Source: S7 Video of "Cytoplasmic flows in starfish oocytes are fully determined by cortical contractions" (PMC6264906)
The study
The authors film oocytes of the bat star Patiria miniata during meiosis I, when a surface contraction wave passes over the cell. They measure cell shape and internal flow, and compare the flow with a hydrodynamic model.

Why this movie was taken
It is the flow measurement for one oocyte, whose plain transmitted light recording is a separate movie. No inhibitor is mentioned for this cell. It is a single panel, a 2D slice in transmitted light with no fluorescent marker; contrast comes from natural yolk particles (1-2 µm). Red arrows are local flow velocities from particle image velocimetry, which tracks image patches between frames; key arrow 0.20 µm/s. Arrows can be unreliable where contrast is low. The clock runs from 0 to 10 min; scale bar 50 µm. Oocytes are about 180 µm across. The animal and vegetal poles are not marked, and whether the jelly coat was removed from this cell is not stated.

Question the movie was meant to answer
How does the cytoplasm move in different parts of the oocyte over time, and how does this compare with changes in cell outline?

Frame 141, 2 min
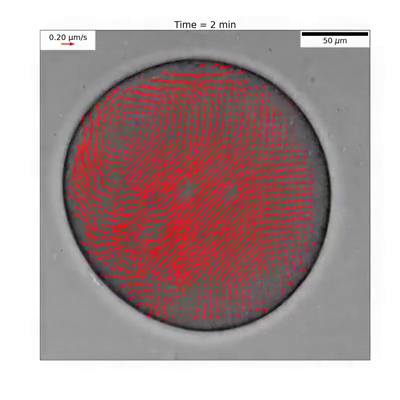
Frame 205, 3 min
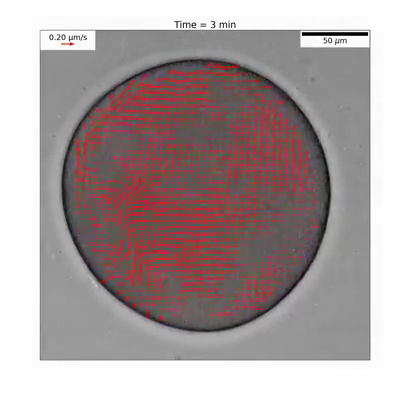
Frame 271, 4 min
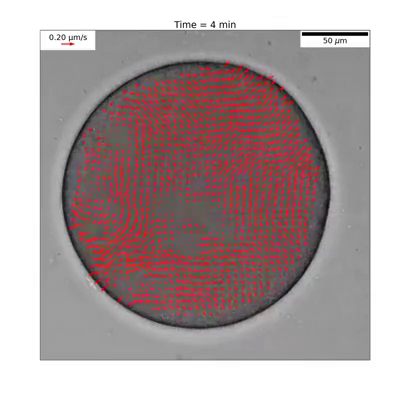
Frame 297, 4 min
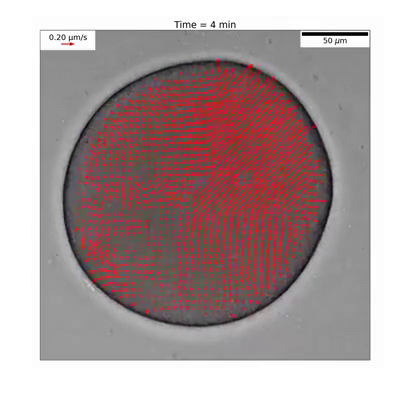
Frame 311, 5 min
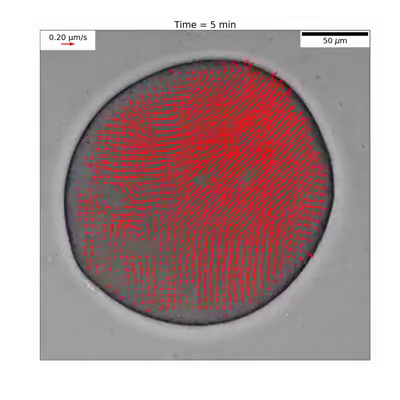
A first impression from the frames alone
A dark subcortical speck seems to slide along the flank away from the animal end and then come back. Frames show a dark speck near the left cortex at almost the same height in frames 1-93. What looks like the same speck lies clearly further from the debris end by frames 259-296, and by frame 425 it is back much nearer its first position, where it stays. The displacement is a few tens of µm by eye, while the cell body first moved slightly the other way, so the speck slipped relative to the cell. Inference: it is a natural tracer of the layer under the cortex, giving the missing sign of tangential sliding before the wave and its reversal as the band passes. Arrows hide it in several frames, so its identity is not certain.

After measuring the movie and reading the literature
Layer under egg surface slides and returns
In one starfish egg cell about to make its polar body, two natural specks and the layer just under the surface slid tens of micrometres away from the polar body end and then slid most of the way back; a second cell showed a much smaller slide of the same kind.

The first reader was right about the motion, wrong about identity, and only partly right about timing. The depth and timing results below rest on one cell; the cause was not tested.

S6 shows this oocyte without arrows, frame for frame and flipped. It contains two dark specks. A, seen early, drifts out of focus from about frame 212 and sharpens again after 370. B, nearer the surface, is the dot at 259-296. The reader joined them.

Both specks slide away from the polar body end and come most of the way back: A by 15 degrees, B by 19. The tracks use hand keypoints, A is blurred at its turning point and B is faint early on. Yolk texture, measured without the specks, predicts A's path closely and B's less well.

Rotation contributes. The core turns up to 5.8 degrees and ends 4.3 degrees rotated. But the opposite flank moves in mirror sense, by a smaller amount, which rotation alone cannot give. Its return overshoots by 6-9 µm, roughly what the leftover rotation predicts.

The surface leads. In three of three sectors the excursion grows toward the outline, from 17.5 to 39 µm on the specks' flank, and an injected shift was recovered. Return flow beneath a fixed surface would do the opposite. The vegetal side shortens while the animal side stretches, then the reverse. Tension that is first vegetal, then animal, is my inference.

The slide starts at frames 44-96 and reverses at 283-294 at seven of seven angles from 70 to 190 degrees. Flattening peaks at 280 at 90 degrees but 341-403 at 130-170 degrees. So the specks turn before local flattening peaks; since that flank begins to sink around 240-250, I cannot say they turn before a broad band first arrives. Deeper in the cell the reversal is less synchronous.

One other untreated oocyte (S3) shows the same order of slides at about 4-7 µm, but its return overshoots the start and its reversal looks tilted in time. Exact return and synchrony are therefore not general findings. The blebbistatin test was too noisy to count.

The source paper points to S6 and S7 for strong tangential flow, shows flow reversal and nearly returning fictitious tracers, and models surface sliding because it is hard to measure. Figs 1-5 and the supplementary figures were not opened. Earlier tension work fits the inferred order; vegetal-directed cortical flow is known in ascidian eggs. What is left as new is a direct one-cell measurement of a known kind of motion. The 1978 description could not be checked.

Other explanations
1. Different specks moving in and out of focus: true for the reader's identity, and B's early track is weak, but the untracked texture makes the same excursion. About 5% as a full explanation.
2. Whole-cell rotation: core rotation of 5.8 deg is about a third of the specks' 15-19 deg, and explains some of the flank difference, but not mirror-opposed motion. A real contributor; about 5% as sole cause.
3. Passive return flow under a fixed surface: would vanish at the surface; the opposite is measured. About 5%.
4. Rim-optics artefact: deeper strips agree in sign and injected shifts are recovered, but the rim texture could include out-of-focus surface. About 5%.
5. Chamber confinement or cell-to-cell variation making this cell's slide unusually large: S3 is several times smaller, and the paper chose S6 as having a strong tangential component. Likely for the size; not tested.

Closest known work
Nearest, opened: PMC6264906 (source). Same cell; it reports strong tangential flow, flow reversal and returning fictitious tracers. Left as new: a direct measurement of the slide, its depth profile and its timing against flattening, in one cell.
PMC5636809 (passages opened): flattening band travels vegetal to animal; search passages show no tangential displacement.
PMC3832532 (passages opened): tension and actin are higher vegetally until 1 minute after bulge onset, then rise animally; fits the inferred order, does not track material.
PMC10866705 (passages opened): vegetal-directed cortical flow in fertilized ascidian oocytes; similar first stroke, different trigger, no matching return in the passages read.
Hamaguchi & Hiramoto 1978: not openable; cited for a pictorial description of these flows and may already contain the reversal.

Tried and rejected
Greedy tracking of A locked onto noise between about frames 290 and 370; replaced by hand keypoints. Debris tracking failed after frame 280. High-order curvature was noisy near the bleb; low orders used, though some peaks there are still out of order (190 deg at 331). Blebbistatin PIV too noisy. A check crashed; a check is the corrected run. Claims dropped on review: that the specks turn before the band arrives, and that the return is almost exact in general.

